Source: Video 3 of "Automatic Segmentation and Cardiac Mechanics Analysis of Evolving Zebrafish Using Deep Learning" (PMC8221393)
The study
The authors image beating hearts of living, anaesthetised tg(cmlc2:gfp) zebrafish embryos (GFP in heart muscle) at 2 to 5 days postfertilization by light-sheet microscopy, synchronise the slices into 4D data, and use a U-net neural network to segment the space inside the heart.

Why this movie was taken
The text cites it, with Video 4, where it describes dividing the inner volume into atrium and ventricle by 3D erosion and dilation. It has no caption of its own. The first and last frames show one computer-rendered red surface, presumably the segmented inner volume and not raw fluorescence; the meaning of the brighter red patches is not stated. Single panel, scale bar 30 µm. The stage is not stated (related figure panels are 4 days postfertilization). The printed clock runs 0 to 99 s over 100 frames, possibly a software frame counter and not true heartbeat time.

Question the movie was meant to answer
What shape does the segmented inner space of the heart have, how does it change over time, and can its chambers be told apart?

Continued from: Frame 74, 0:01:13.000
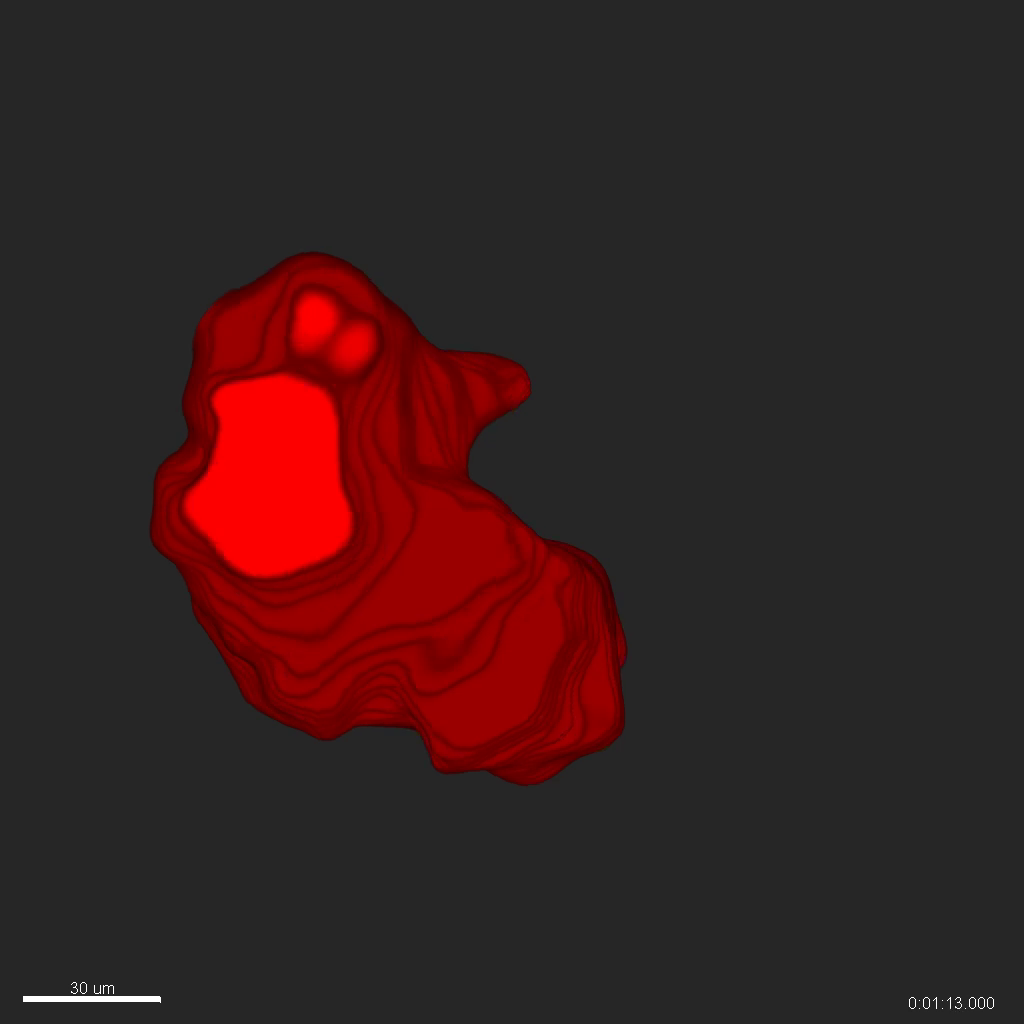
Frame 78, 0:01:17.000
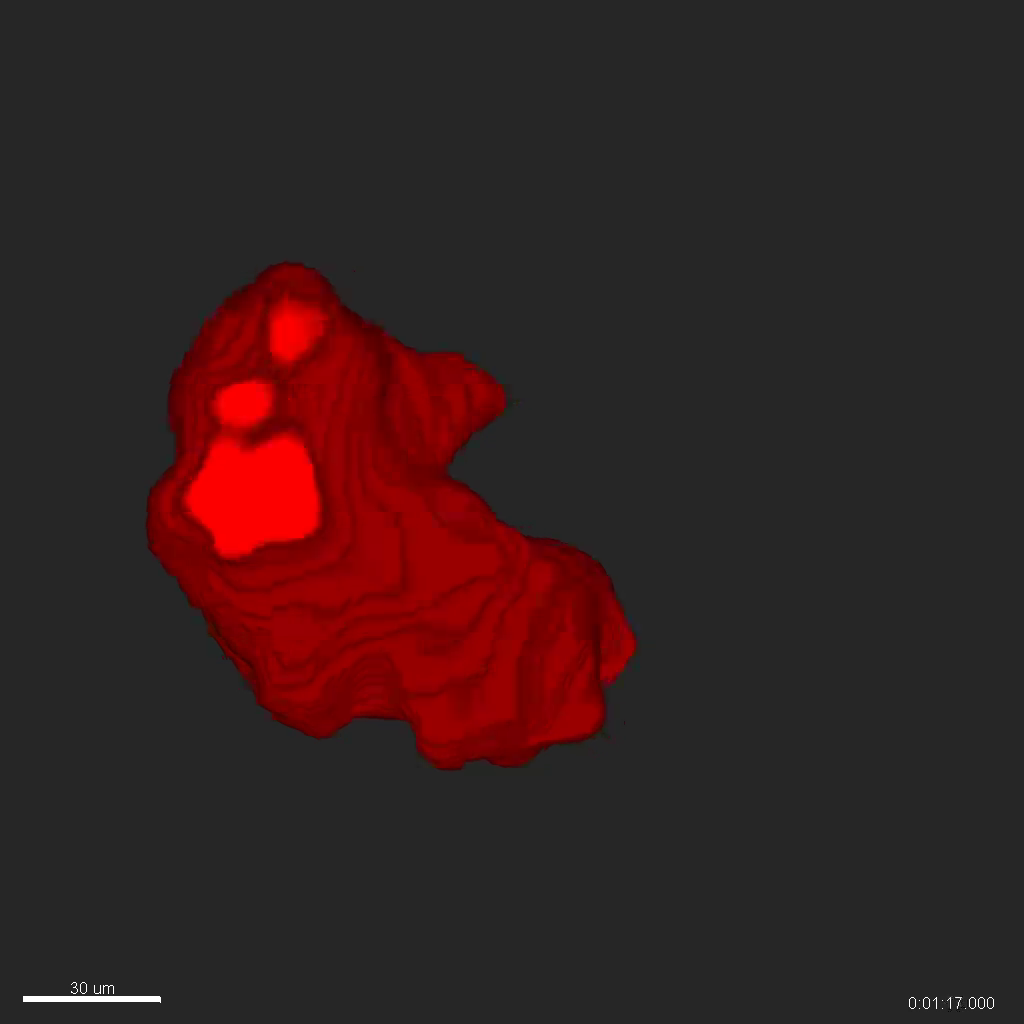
The chamber is starting a third contraction, and its shortening muscle seems to swing or twist the cavity as well as squeeze it. The cavity's two ends draw together by 2–4 µm each, the far end of the broad body mostly in the last steps and the opposite end more steadily. The outer shoulder bulges 3–4 µm, but the wall beside the notch moves the same way by a similar amount, so sideways swing or twist explains this better than rounding. The partner chamber's outline grows by about 60% over the same interval, so it is already refilling.

The rounder patch merges with the main one at 74 s. The joined patch then narrows and splits into three by 77 s, about half its earlier area, probably as the lumen now recedes.

The breakup, and a flap emerging stepwise from the lobe across the notch, recur about 34 units after 43–44 s. The slim lobe retracts 5–6 µm, mostly in one step, as a shift of the cut along the canal would produce.

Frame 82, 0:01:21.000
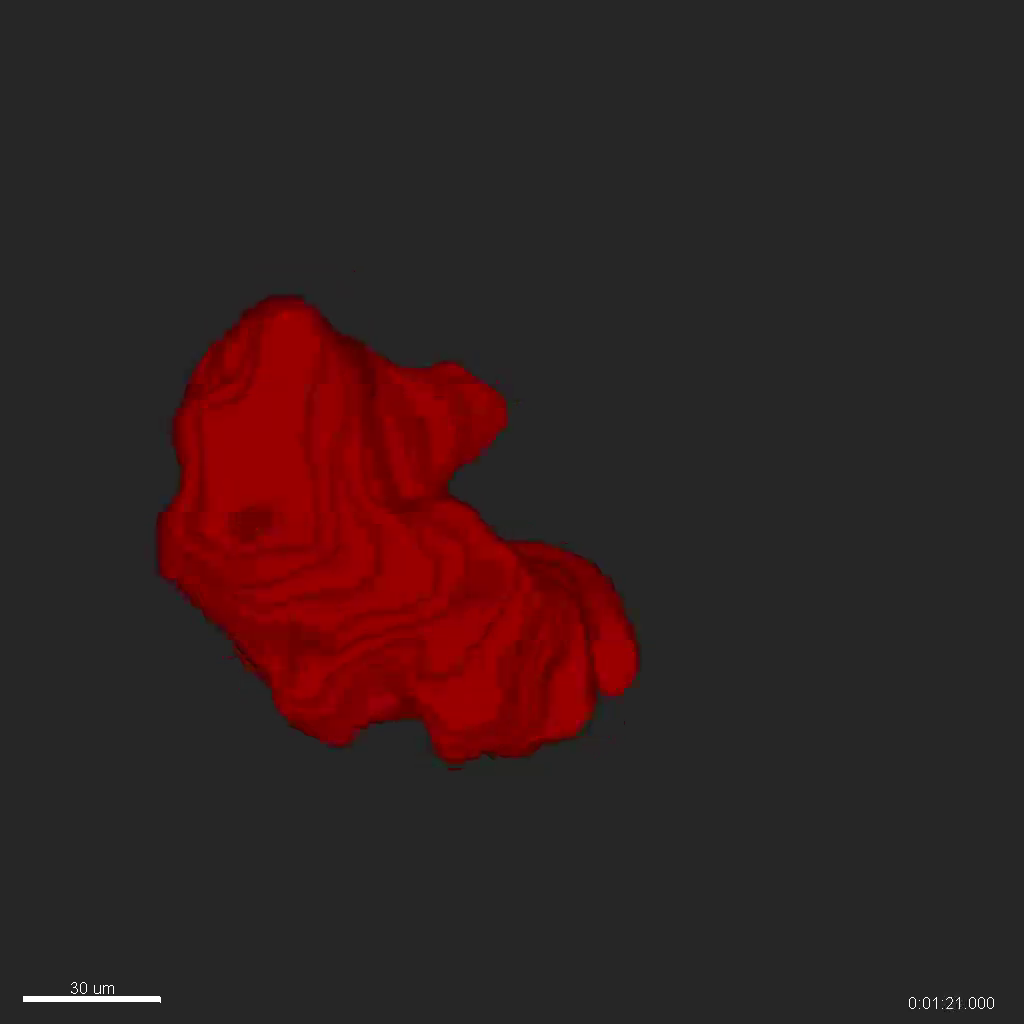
The broad body is now emptying in a third contraction, as its shortening muscle draws the cavity in. Its far end retreats steadily by nearly 2 µm per step, about 7 µm in all, while the opposite end moves only about 1 µm. The outer shoulder reverses its bulge and withdraws by about 2 µm, so sideways swing is no longer enough to explain the change, although twisting could contribute. The partner chamber's outline grows by about a fifth, again opposite in phase.

The two outer bright patches vanish in one step, leaving shallow dimples or domes. The main patch then shrinks stepwise and is gone at 81 s, and the terrace narrows. If these are cut faces, the lumen leaves the stack's edge from the far end first, about 33 units after the same loss by 48 s.

The flap across the notch becomes more exposed by about 3 µm while the lobe beside it draws in by 2 µm. A thin lumen could be taking up blood, but the retreating lobe may simply uncover it. The slim lobe keeps its reach.

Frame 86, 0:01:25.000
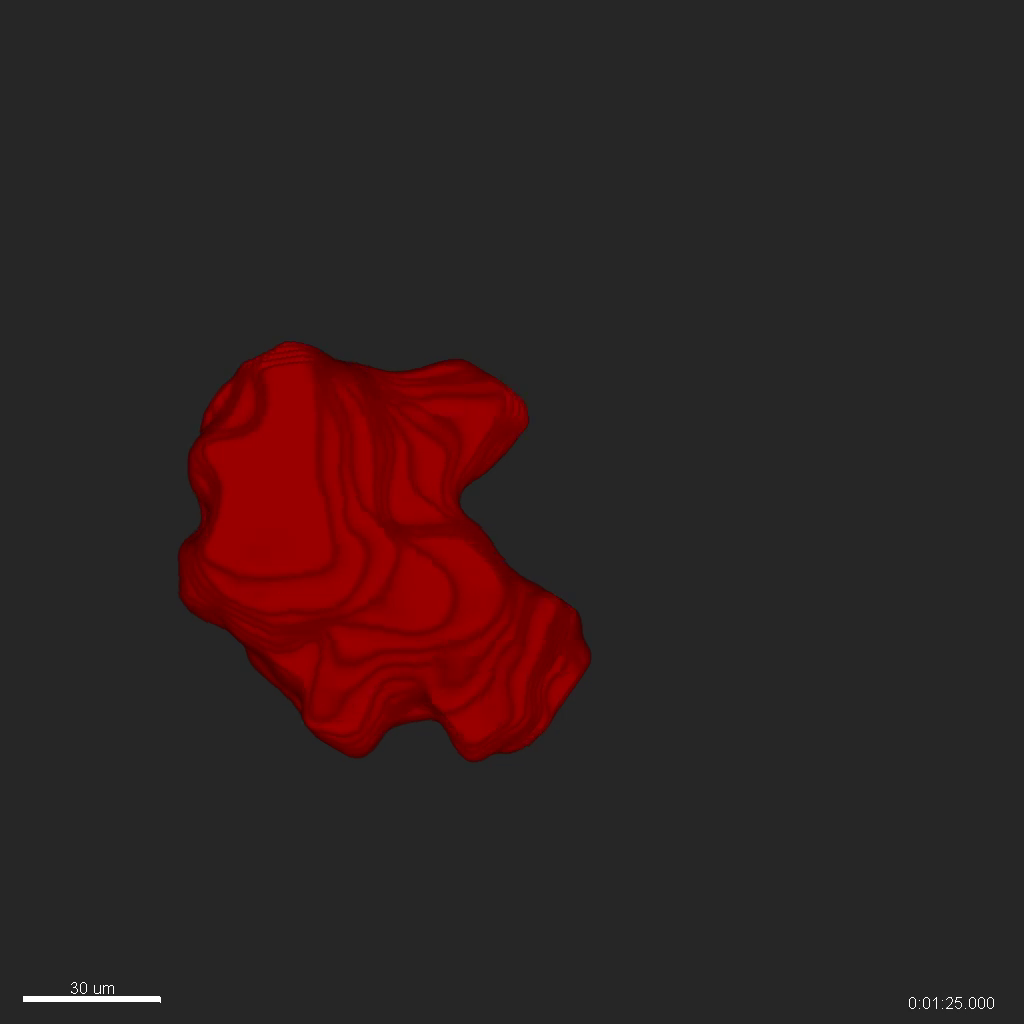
The broad body keeps emptying in this third contraction, and it now seems to lose depth as well as length. Its far end retreats steadily by about 2.5 µm per step, 10 µm in all, and its outer side draws in about 5 µm, while the margin of the lobe across the notch barely moves apart from the lost flap. Muscle shortening toward a tethered end explains this better than drift, though twisting could add to it. The partner chamber's outline is nearly steady, as at this stage of the earlier beats.

The flat terrace breaks into two islands by 83 s, then one, then none, leaving a broad flat level beneath. If each level is an optical slice, the lumen has receded by about one slice.

The flap vanishes in one step at 82 s, about 33 units after its last loss. The undivided companion still showed a remnant just after the first such loss, so the thin lumen probably drops out of the processing at a repeatable phase. The slim lobe retracts about 4 µm, then regrows about 8 µm by 85 s, as after 50 s. As a canal stump, it could be refilling, rotating or simply cut farther along.

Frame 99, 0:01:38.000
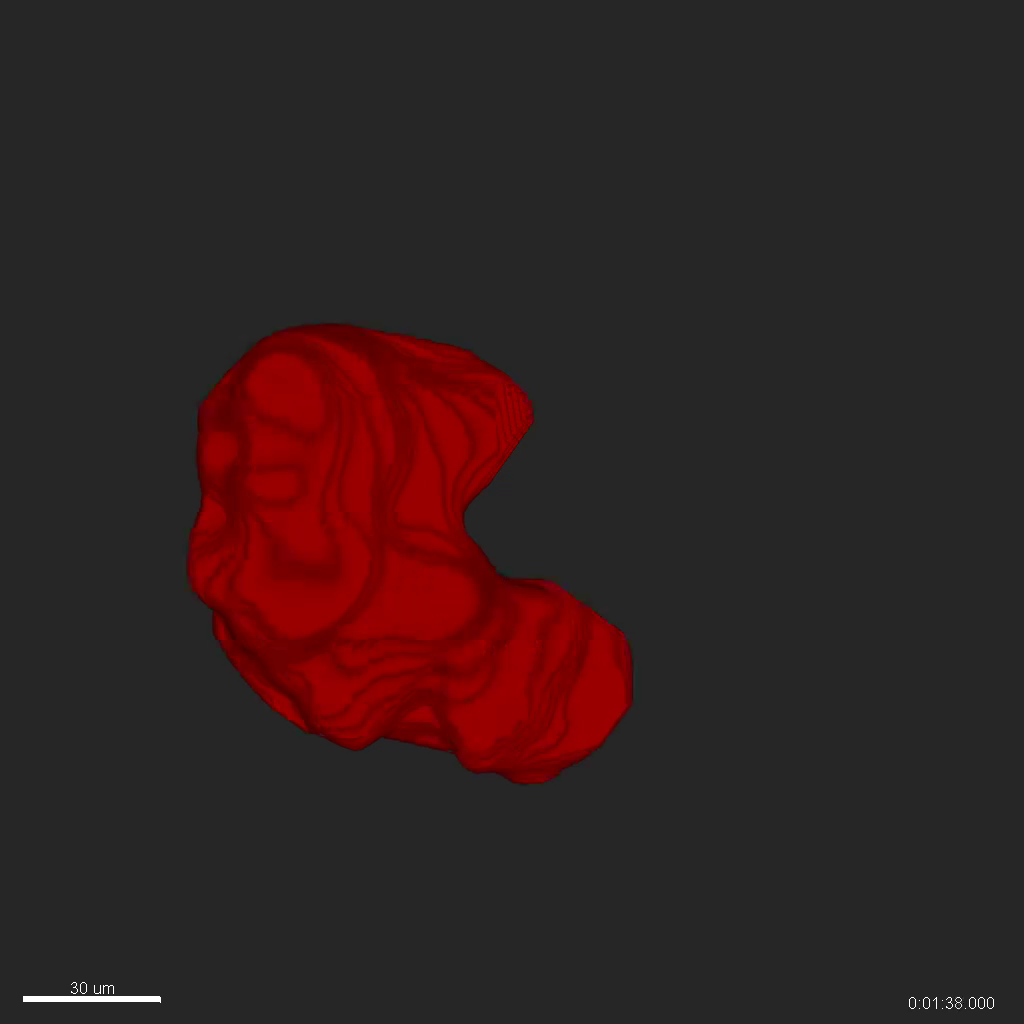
The chamber passes through its most contracted state a third time and starts to refill, while its partner does the reverse. The broad body's far end draws in about 6 µm by 92 s, holds, then advances about 10 µm by 98 s. The partner's outline grows by about a fifth, peaks at 94–95 s, and falls by about a fifth by 98 s. Relaxing muscle and blood arriving across the canal probably explain the renewed growth. New small islands on the flat terrace suggest the lumen is also regaining depth.

The blunt lobe across the notch follows later. It keeps its reach until 91 s, loses nearly 20 µm by 94 s, and returns by about 20 µm only after 96 s, when the body is already expanding. Random dropout is unlikely, since this matches the losses near 27 and 58–61 s. The undivided companion retained the lobe during the first of these losses, so the blunt, cleft stump at 96 s is better read as a squeezed neck repeatedly severed in processing than as a second chamber contracting late. The beat that alternates is therefore between this chamber and its separately rendered partner, not between lobes of this surface.

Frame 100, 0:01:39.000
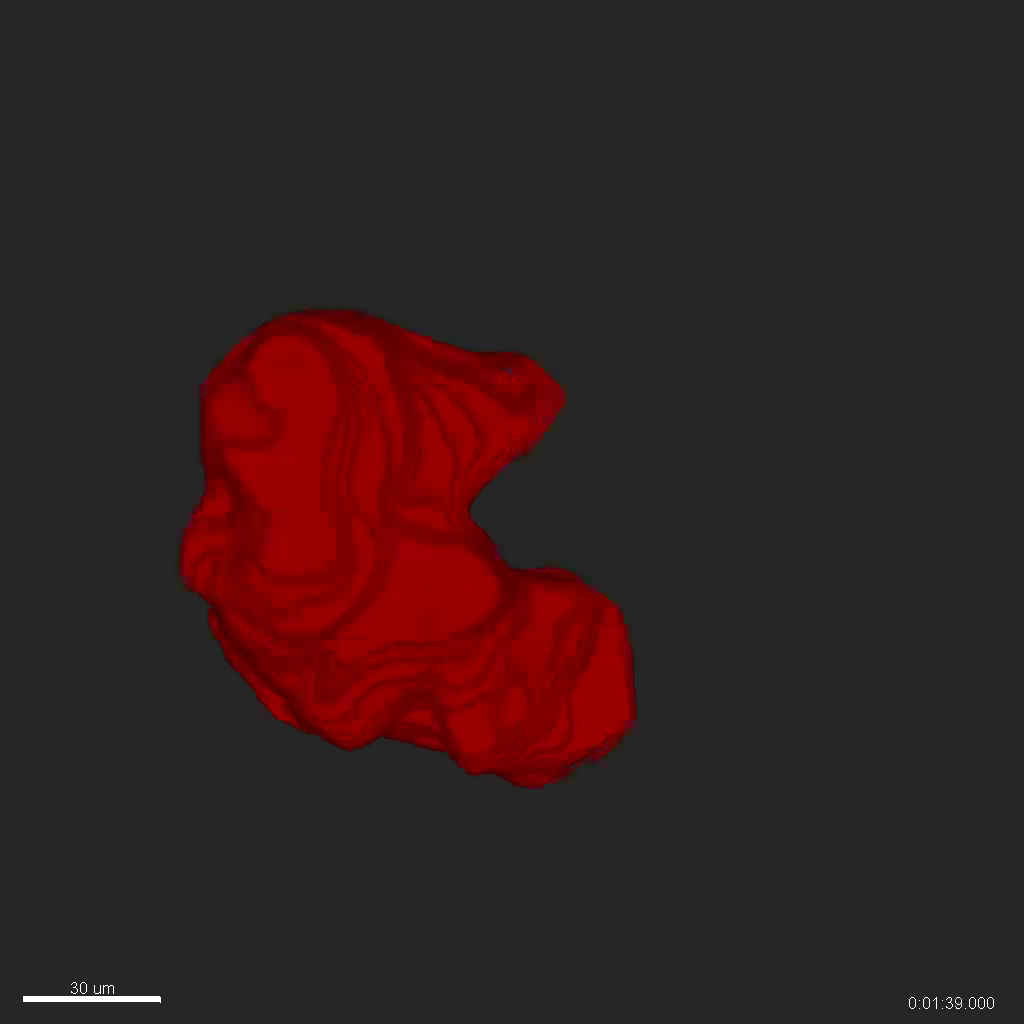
The broad body is still refilling, with its relaxed wall probably stretched by incoming blood in depth as well as length. Its far end advances about 3 µm in one step, and its wall facing the notch bulges slightly toward it. The lobe across the notch moves its outer edge by only about 1 µm, so drift is not enough to explain this. The separate islands on the terrace merge into one long flat level, suggesting that more lumen has reached that slice, though tilt could help. The partner chamber's outline is about 4% smaller than one step earlier, in keeping with blood moving across the canal.

The slim lobe lengthens by about 7 µm in the same step and turns from blunt to pointed. In a canal stump, such a jump could be filling, rotation or a shift in where the chambers were cut apart.

The movie ends in early filling, about 33 units after the similar stage at 66 s, so the beat has repeated almost three times. The surface shows one chamber that rhythmically shrinks and swells; the separation from its partner was made before rendering, and the surface alone does not prove whether it is atrium or ventricle.

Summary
In this living zebrafish embryo, heart muscle encloses the blood-filled cavity rendered here as a surface. The surface is probably one chamber, already split from the other. Companion movies, very probably of the same heart, show the undivided cavity and the partner chamber. The slim lobe lies on the bridge between the two, so it is probably the stump of the atrioventricular canal. Muscle cells shorten to expel blood, then relax so that inflowing blood stretches the wall again. This cycle runs almost three times, repeating about every 33–34 clock units. Zebrafish embryo hearts beat about 120–150 times per minute (PMC5679653), so the clock is probably a frame counter.

The broad body fills until about 7 s, 40 s and 73 s, and contracts from about 10, 44 and 77 s. It is smallest near 27–29, 58–61 and 92–94 s, then refills. Its far end travels over 20 µm, and the outline's greatest length falls from about 130 µm at 73 s to about 107 µm at 21 s. The bright patches, perhaps lumen cut at the stack's edge, appear when the body is full and vanish as it empties. Swinging or twisting probably adds to these changes.

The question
The movie shows one chamber with a broad body, a slim canal stump and a blunt lobe around a notch (0, 73 s). It also clearly shows rhythmic change: full at 73 s, emptying at 49 s, small at 21 s and refilling at 99 s. Volume itself is not measured, and one viewing angle cannot separate shrinkage from rotation.

This movie alone cannot tell the chambers apart, because the notch and the waist near 56 s lie within one chamber. Together with its companions it can. The outlines of this chamber and its partner change in opposite directions (correlation about −0.9), the mirror-image pattern expected of atrium and ventricle (PMC6826023). Thus the division by erosion and dilation seems to work overall, though it handles thin parts poorly. This chamber is probably the ventricle, because its wall is ridged in the undivided companion and trabeculae form first in the ventricle (PMC5477525), but no marker proves it.

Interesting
First, the chamber fills faster (about 10–12 units) than it empties (about 17–20), and nearly all of its filling coincides with the partner's emptying (28–39 s). This could mean that atrial contraction, more than passive inflow, fills the ventricle. Confidence is moderate for the timing and low for the cause; 3D volume curves of both chambers with tracked red blood cells would test it.

Second, the blunt lobe vanishes near 27–31, 59–64 and 92–97 s, when the chamber is smallest. The undivided companion keeps it at 28 and 30 s, so the division step probably severs its squeezed neck. This would make the chamber seem too small at the end of contraction and overstate its ejection. Confidence is moderate; comparing volumes before and after division with manual outlines would test it.

Third, the slim lobe is about 12 µm longer at 21 s, with the body small, than at 73 s, with the body full. The stump may end where the chambers were cut, so its length need not follow blood flow. Confidence is moderate; a marker for the atrioventricular canal or valve would show where the cut falls.

